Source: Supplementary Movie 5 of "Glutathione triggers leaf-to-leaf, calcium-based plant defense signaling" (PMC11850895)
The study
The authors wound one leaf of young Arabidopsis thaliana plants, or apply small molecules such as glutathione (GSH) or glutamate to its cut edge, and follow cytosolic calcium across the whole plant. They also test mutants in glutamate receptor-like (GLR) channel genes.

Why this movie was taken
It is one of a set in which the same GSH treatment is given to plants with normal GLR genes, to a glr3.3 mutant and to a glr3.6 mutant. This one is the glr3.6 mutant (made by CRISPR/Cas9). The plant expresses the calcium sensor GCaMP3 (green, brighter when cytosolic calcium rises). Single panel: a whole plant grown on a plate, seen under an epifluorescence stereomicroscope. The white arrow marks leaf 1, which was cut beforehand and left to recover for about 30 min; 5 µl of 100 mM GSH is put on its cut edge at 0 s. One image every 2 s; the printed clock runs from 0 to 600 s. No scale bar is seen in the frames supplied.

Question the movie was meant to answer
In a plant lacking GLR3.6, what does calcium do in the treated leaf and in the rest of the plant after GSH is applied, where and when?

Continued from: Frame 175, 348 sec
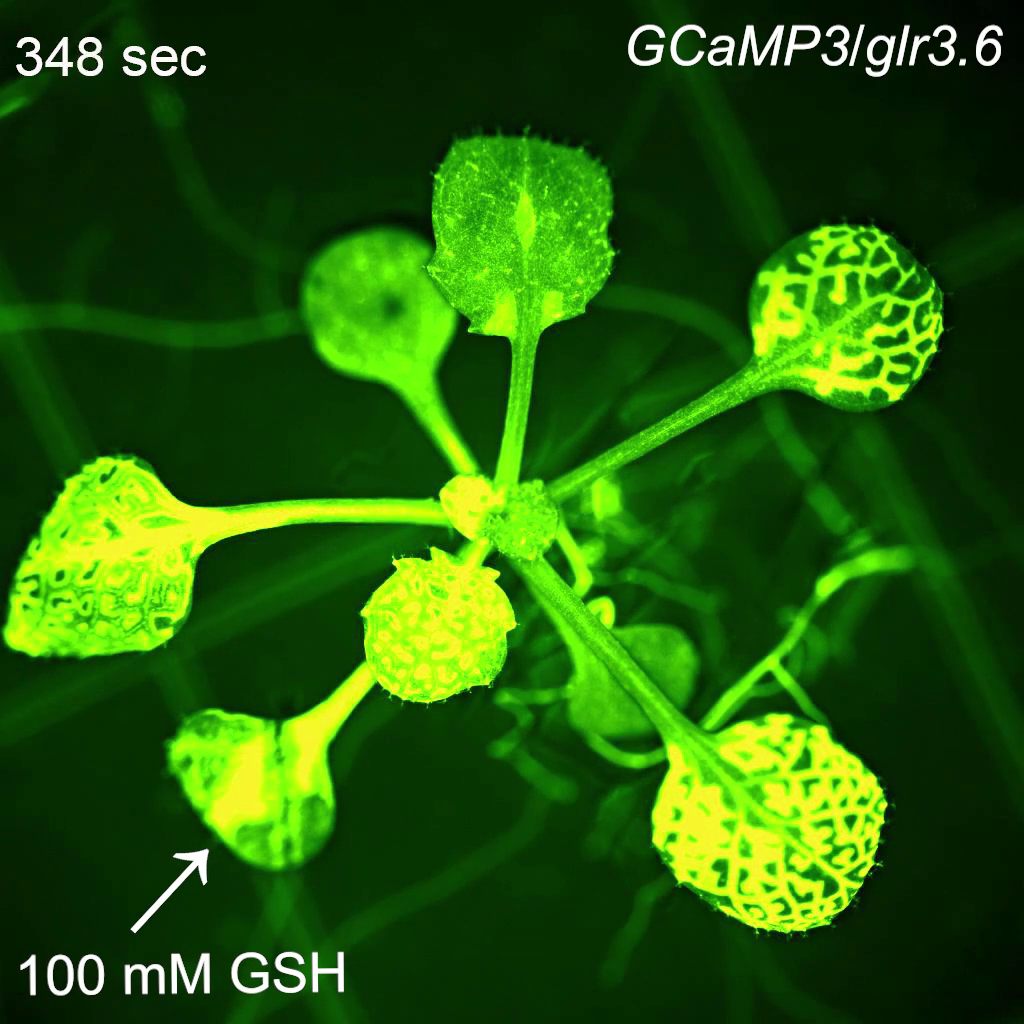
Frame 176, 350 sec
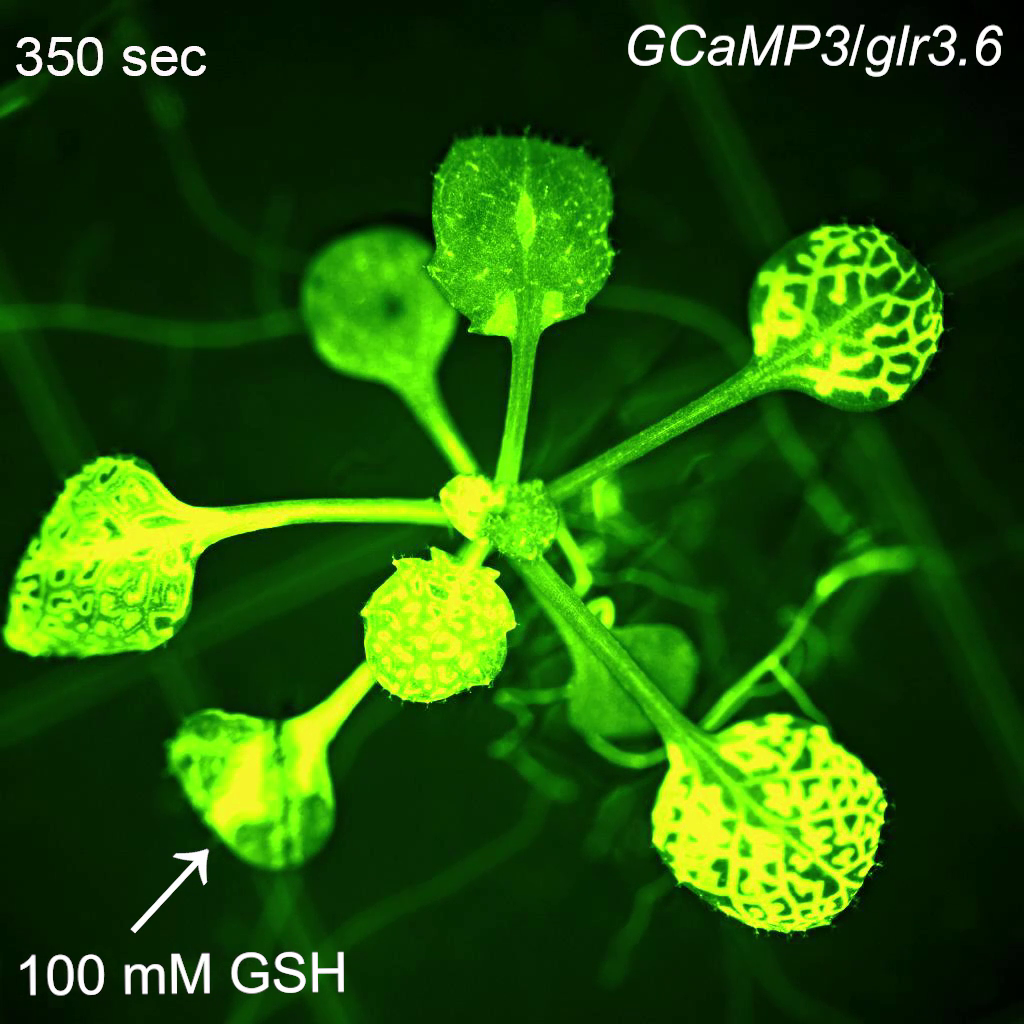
The rosette holds nearly the same calcium state over these two seconds, as expected when filling an areole takes about a minute. The leaf on the far side of leaf 1 and the one farther round the crown keep their thickened vein networks. The older leaf keeps its nested loops, and GCaMP3 stays high in the young leaf and in leaf 1's petiole and midblade.

The youngest large leaf's scattered streaks stand out more sharply at 350 s. That sudden gain is largely a display change, because the whole image darkens in the same step, but it exposes streaks that were already strengthening. The leaf is therefore in an early, patchy phase of recruitment, probably in fine-vein cells, as in the other leaves, which also began while their petioles stayed dim. The bright patches at its base and midrib do not change, so they are not driving the new streaks, and neither probable cotyledon shows a response.

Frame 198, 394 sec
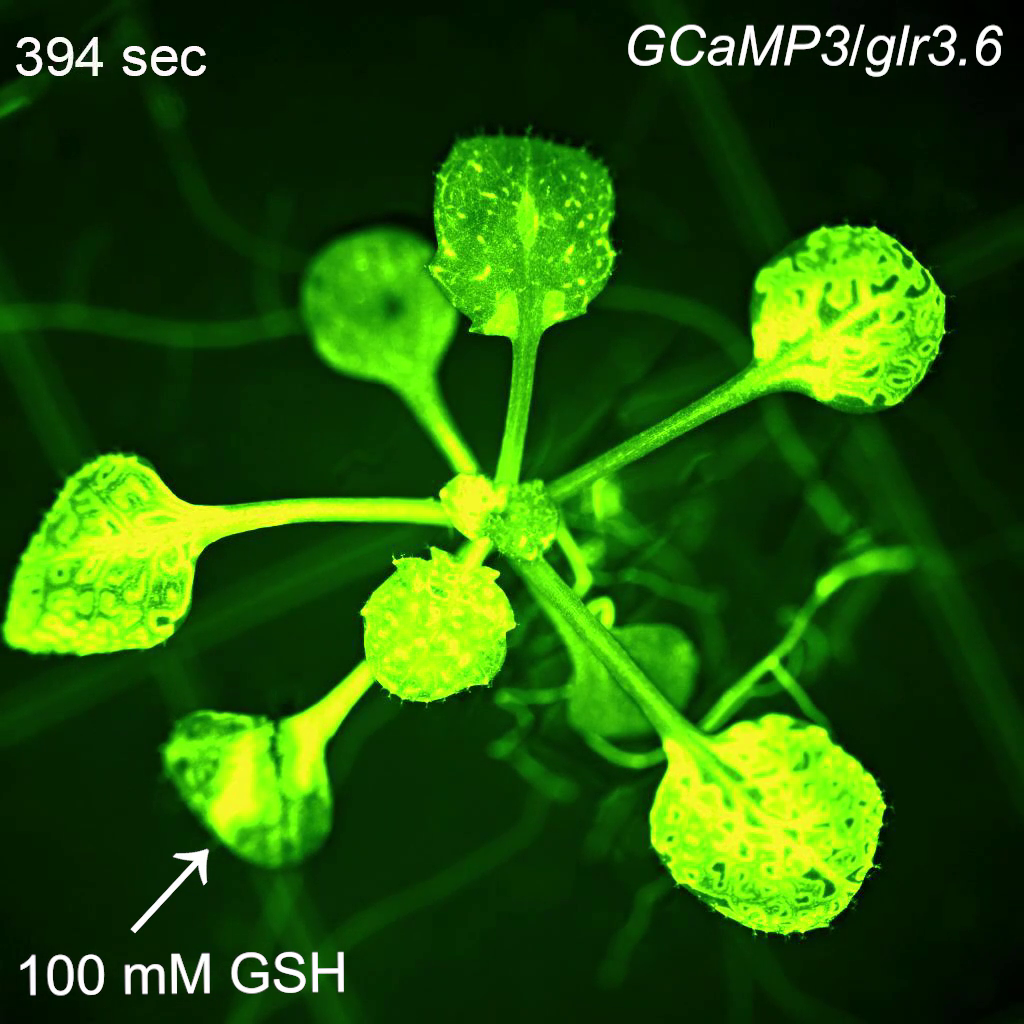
The calcium response now reaches recovery in the late leaves and strengthens in the last one recruited, all without GLR3.6. In the leaf farther round the crown, GCaMP3 broadens from the veins until about 372 s, and its midrib brightens while the petiole stays dim. From about 380 s the tissue along the distal margin dims and fine loops appear, spreading by 394 s, while parts nearer the base are still filling. The large leaf on the far side of leaf 1 also develops loops and dimmer gaps. Pumps are therefore probably restoring low calcium behind mesophyll fronts in these leaves too, making this sequence general rather than peculiar to the first responders.

In the youngest large leaf, the streaks steadily brighten and multiply, so recruitment is now clear. They remain mostly short and unconnected, probably fine-vein cells activated in patches, though cells around trichome bases are possible. The probable cotyledons show no distinct response.

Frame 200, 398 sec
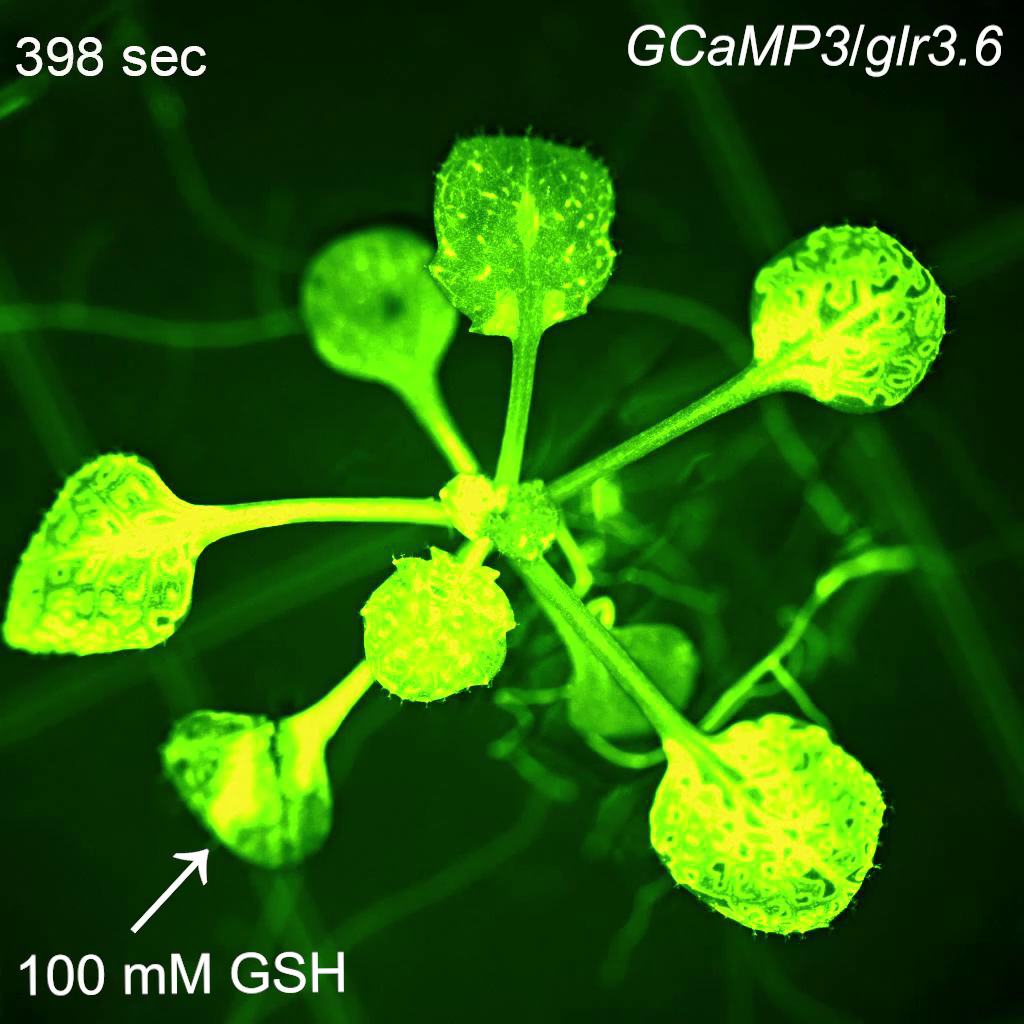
The rosette's calcium state changes little over these four seconds, and the small overall brightening is not a new calcium rise. GCaMP3 signal lifts together in the probable cotyledons, petioles, roots and even the empty background at 398 s, which points to an illumination or display shift, so the cotyledons still cannot be counted as responding.

Pattern is safer evidence than brightness here. In the youngest large leaf, thin lines near the side margins now stand out a little more between the bright streaks. This would fit fine-vein cells starting to link up, and would favour veins over trichome bases as the source, but the shift could also have exposed faint veins that were already there. Its petiole shows no advancing front. The leaf farther round the crown keeps fine loops in its dimmer distal part and high calcium toward its base, so recovery there is still incomplete.

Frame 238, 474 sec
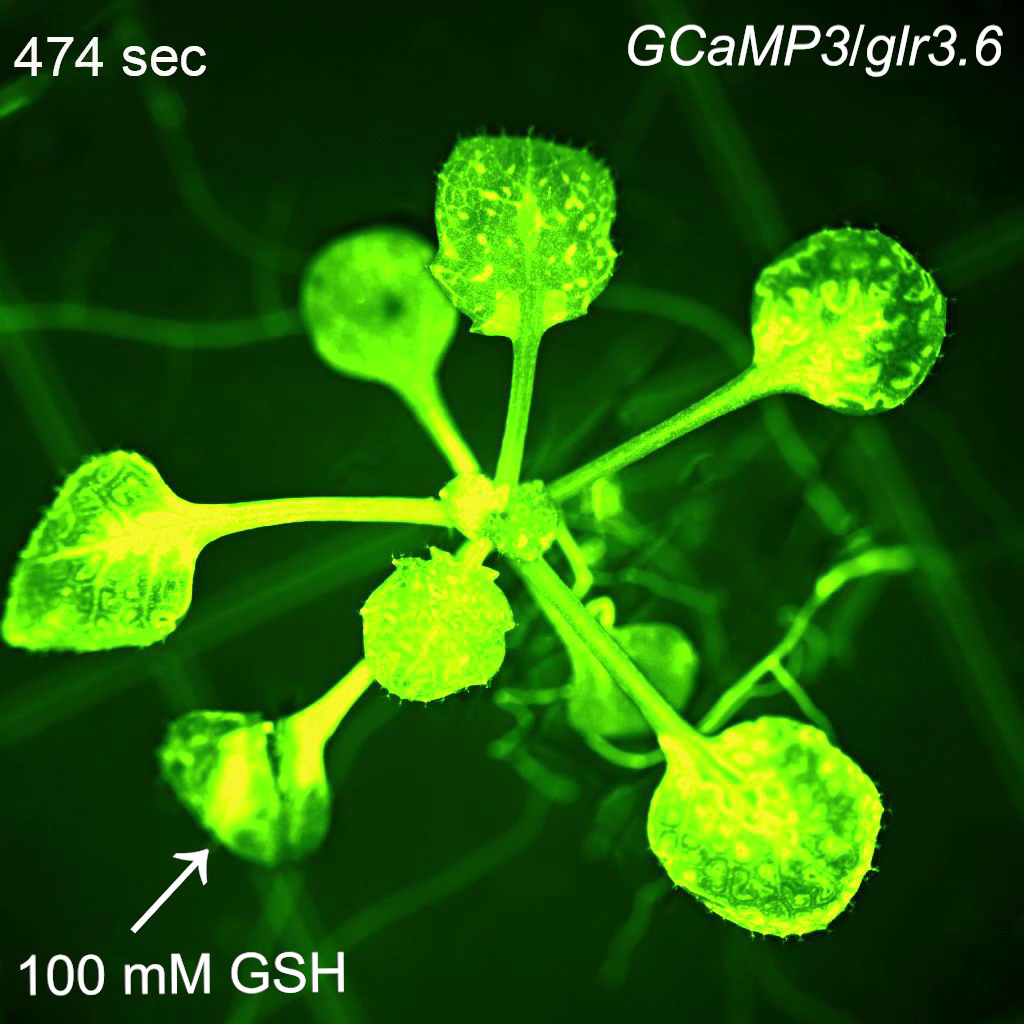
Recovery now dominates the responding leaves, and the fronts finish closing in on the areoles without GLR3.6. In the leaf farther round the crown, distal loops shrink into arcs and isolated patches over about 75 s while GCaMP3 falls around them, leaving dim tissue. This is the clearest support yet for a mesophyll relay with calcium removal behind it. The proximal blade stays high and still carries loops, so recovery is most advanced in the distal half, perhaps because basal cells were recruited later or are still being stimulated.

The large leaf on the far side of leaf 1 also dims, mainly in its distal half, as its loops blur. The older leaf's blade declines more than its midrib and petiole, suggesting longer calcium elevation along its vascular route. Leaf 1 keeps a high petiole, but its wetted tip falls by about a third, so the first cells to respond are well into recovery or are losing sensor signal.

In the youngest large leaf, streaks broaden slowly but stay mostly separate; its vein cells are probably receiving a weak signal. One probable cotyledon now joins late: from roughly 430 s the one beneath the far-side leaf's petiole brightens in patches at its distal edge and in streaks at its base. It is out of focus, but these local patches cannot come from an overall brightness shift. The other brightens only gradually, at its distal margin and petiole, which is less decisive.

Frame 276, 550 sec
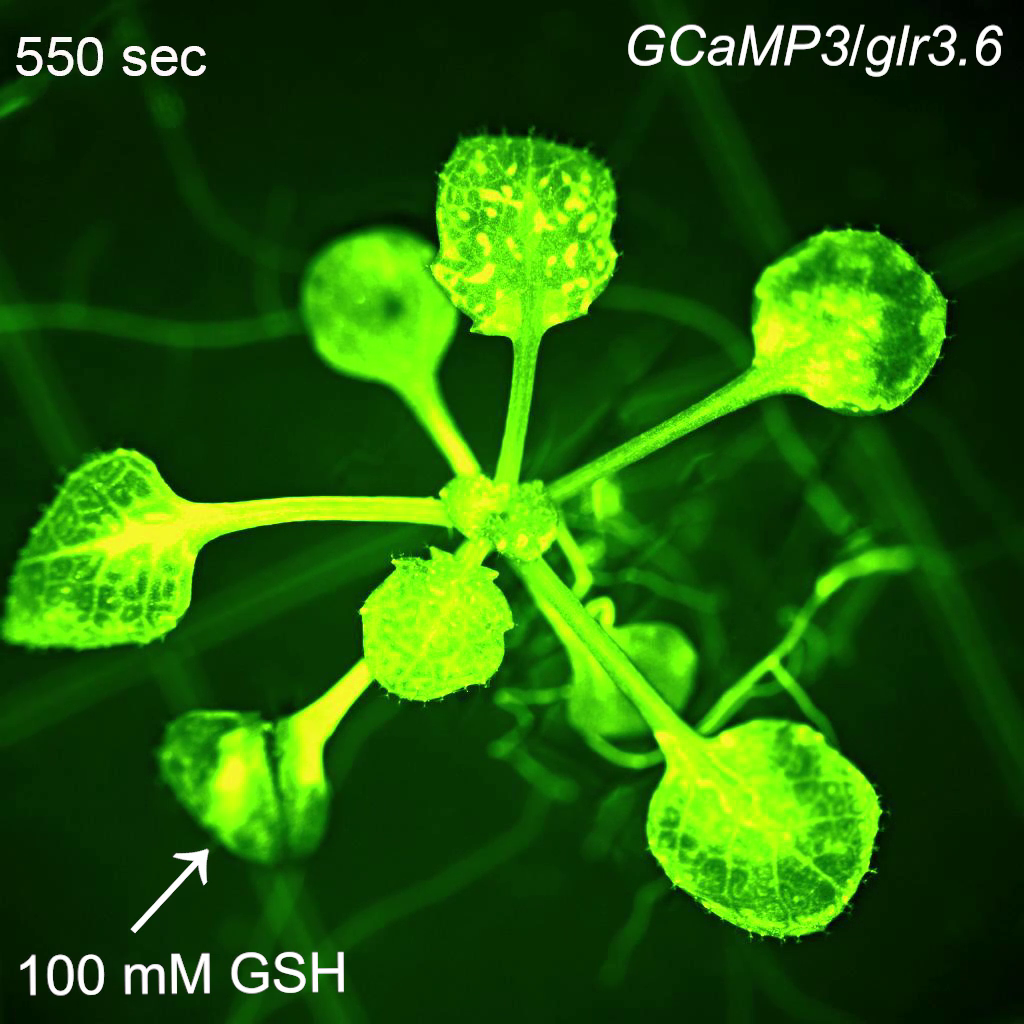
The responding leaves now separate into two states without GLR3.6: mesophyll recovers while cells along the veins stay high. In the large leaf on the far side of leaf 1, loops fade over about 50 s and the branching veins stand out against dimmer areoles. The older leaf does the same: its areoles lose more than a quarter of their signal while its vein mesh hardly changes, and midrib and petiole stay bright. Veins were faint at rest, so reporter abundance alone is unlikely to explain this. Vein cells probably still receive agonist or remove calcium more slowly; a second rise there is possible, since bright mesophyll could have hidden it.

In the leaf farther round the crown, most remaining distal patches disappear, leaving a dim outer half beside a still-active base. A thin strip at its edge, and a broader rim in the large leaf, stay bright, so recovery does not simply sweep from margin to base.

In the youngest large leaf, the streaks thicken into larger patches, so slow recruitment of surrounding cells continues. In leaf 1 the blade now clearly declines, least in the petiole and most in the wetted tip, which is becoming dim. The lower probable cotyledon keeps its distal patches and basal streaks, and the other continues its slow rise.

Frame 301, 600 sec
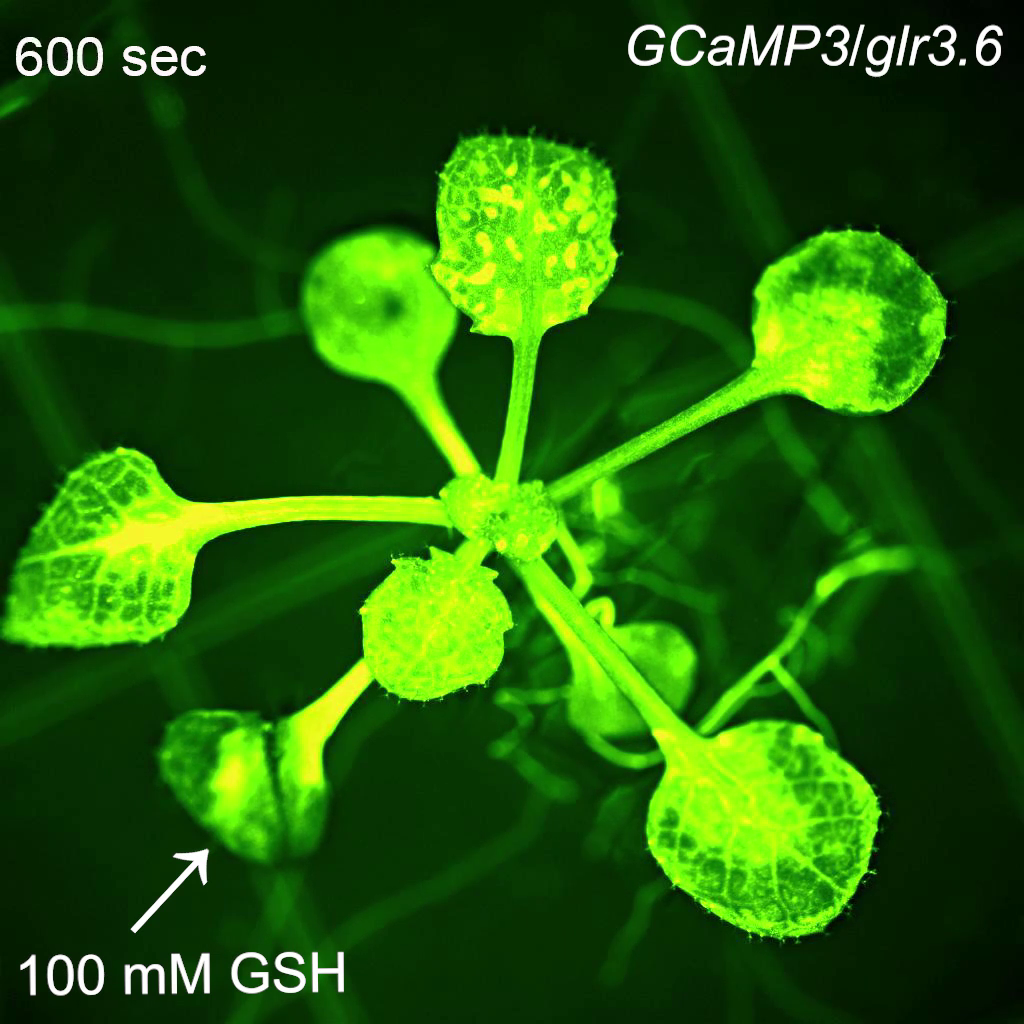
The rosette ends the movie with a lasting vein signal and only partly recovered mesophyll, so the response without GLR3.6 is unfinished about nine minutes after contact. In the older leaf, clearance has almost stalled: a clean vein mesh stays high while the areoles hold steady, still brighter than at rest. In the large leaf on the far side of leaf 1 the areoles fall only slightly further. The leaf farther round the crown keeps a dim outer half and an active base that is becoming smoother. Prolonged agonist supply along the veins would explain this split, though slower calcium removal there is also possible.

Leaf 1's blade keeps falling, with the wetted tip now dim, while its petiole barely changes, so the export route outlasts stimulation of the tip. The youngest large leaf's patches barely grow. The lower probable cotyledon still shows distal patches and basal streaks, and the other remains raised at its distal margin and petiole.

Five expanded leaves besides leaf 1, and probably at least one cotyledon, have responded, so GLR3.6 is dispensable for this spread. Whether its loss slows or weakens the signal requires the matched plant with normal GLR genes, and a role for GLR3.3 requires its mutant.

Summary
Leaf 1 of this glr3.6 rosette turned a local chemical cue into a slow calcium signal that travelled through the connected vasculature. GSH appeared to touch the blade at about 42 s, jolting the plant, and GCaMP3 rose there by 44-48 s. The signal then reached leaf 1's veins and petiole (124-162 s), the overlapping young leaf (about 196 s), the adjacent older leaf (about 212-218 s), the large leaf on the other side (about 246 s) and the leaf farther round (about 260-268 s). The youngest large leaf joined last of the expanded leaves, with faint specks after about 310 s becoming clear streaks by 350-394 s. A small crown leaf also brightened from about 218 s. One probable cotyledon developed patches from roughly 430 s; the other rose only gradually and less decisively.

In most expanded leaves minor veins rose first, then the mesophyll between them. Loops closed into the areoles while cells behind them dimmed, probably as pumps restored low calcium. By 600 s mesophyll had recovered partly and unevenly, veins stayed high, and leaf 1's wetted tip had become dim while its petiole stayed bright. The probable driver is GSH or released glutamate moving through the vein apoplast and opening GLR3.3 or other channels, but the movie does not identify it. In other work GSH fed into the xylem triggers electrical signals in a distant leaf (PMC10828190).

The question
Without GLR3.6, GSH still raises calcium strongly in the treated leaf within seconds of contact, and the signal still spreads to five other expanded leaves, and probably to at least one cotyledon. The movie answers where and when clearly: 162 s shows export into leaf 1's petiole, 290 s four recruited leaves, 350 s mesophyll filling and 600 s incomplete recovery. The paper's companion movies help with GLR3.6's role. The plant with normal GLR genes shows the same vein-then-mesophyll response, in a similar number of leaves, starting roughly two minutes after contact against about two and a half here, and its blades dim sooner. The glr3.3 plant shows mainly a weak, lasting rise along midribs and veins, with little filling of its expanded blades. GLR3.6 therefore looks dispensable and GLR3.3 more important, but one plant per genotype, with different leaf sizes and drop placement, cannot establish slowing or weakening. Osmotic, acid and touch effects of the drop also need a control.

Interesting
Loops close inward in the areoles (290-474 s), suggesting that mesophyll passes on a transient calcium rise rather than simply filling. I am fairly confident of the pattern, less of the mechanism, because saturation and sharpening may contribute. Unsaturated, higher-magnification imaging with a glutamate sensor such as iGluSnFR could separate a calcium relay from diffusing agonist.

Minor veins respond before the midrib and petiole visibly do, and the half facing leaf 1 leads in several leaves. The paper's close-ups of normal plants show the same minor-veins-first order after GSH, whereas glutamate lights the midrib, veins and petiole together. That makes GSH itself a better candidate than glutamate for the travelling cue. I am confident of the order, but a deep petiole rise could be hidden. Vein-specific GCaMP and dye tracing from leaf 1 would test the route.

Veins stay high while mesophyll recovers (474-600 s), suggesting lasting agonist supply or slower calcium removal. I am moderately sure, since resting veins were faint. Cutting leaf 1's petiole late, with a mock cut elsewhere, could test supply, although the cut itself may trigger calcium; a ratiometric sensor would control for expression.

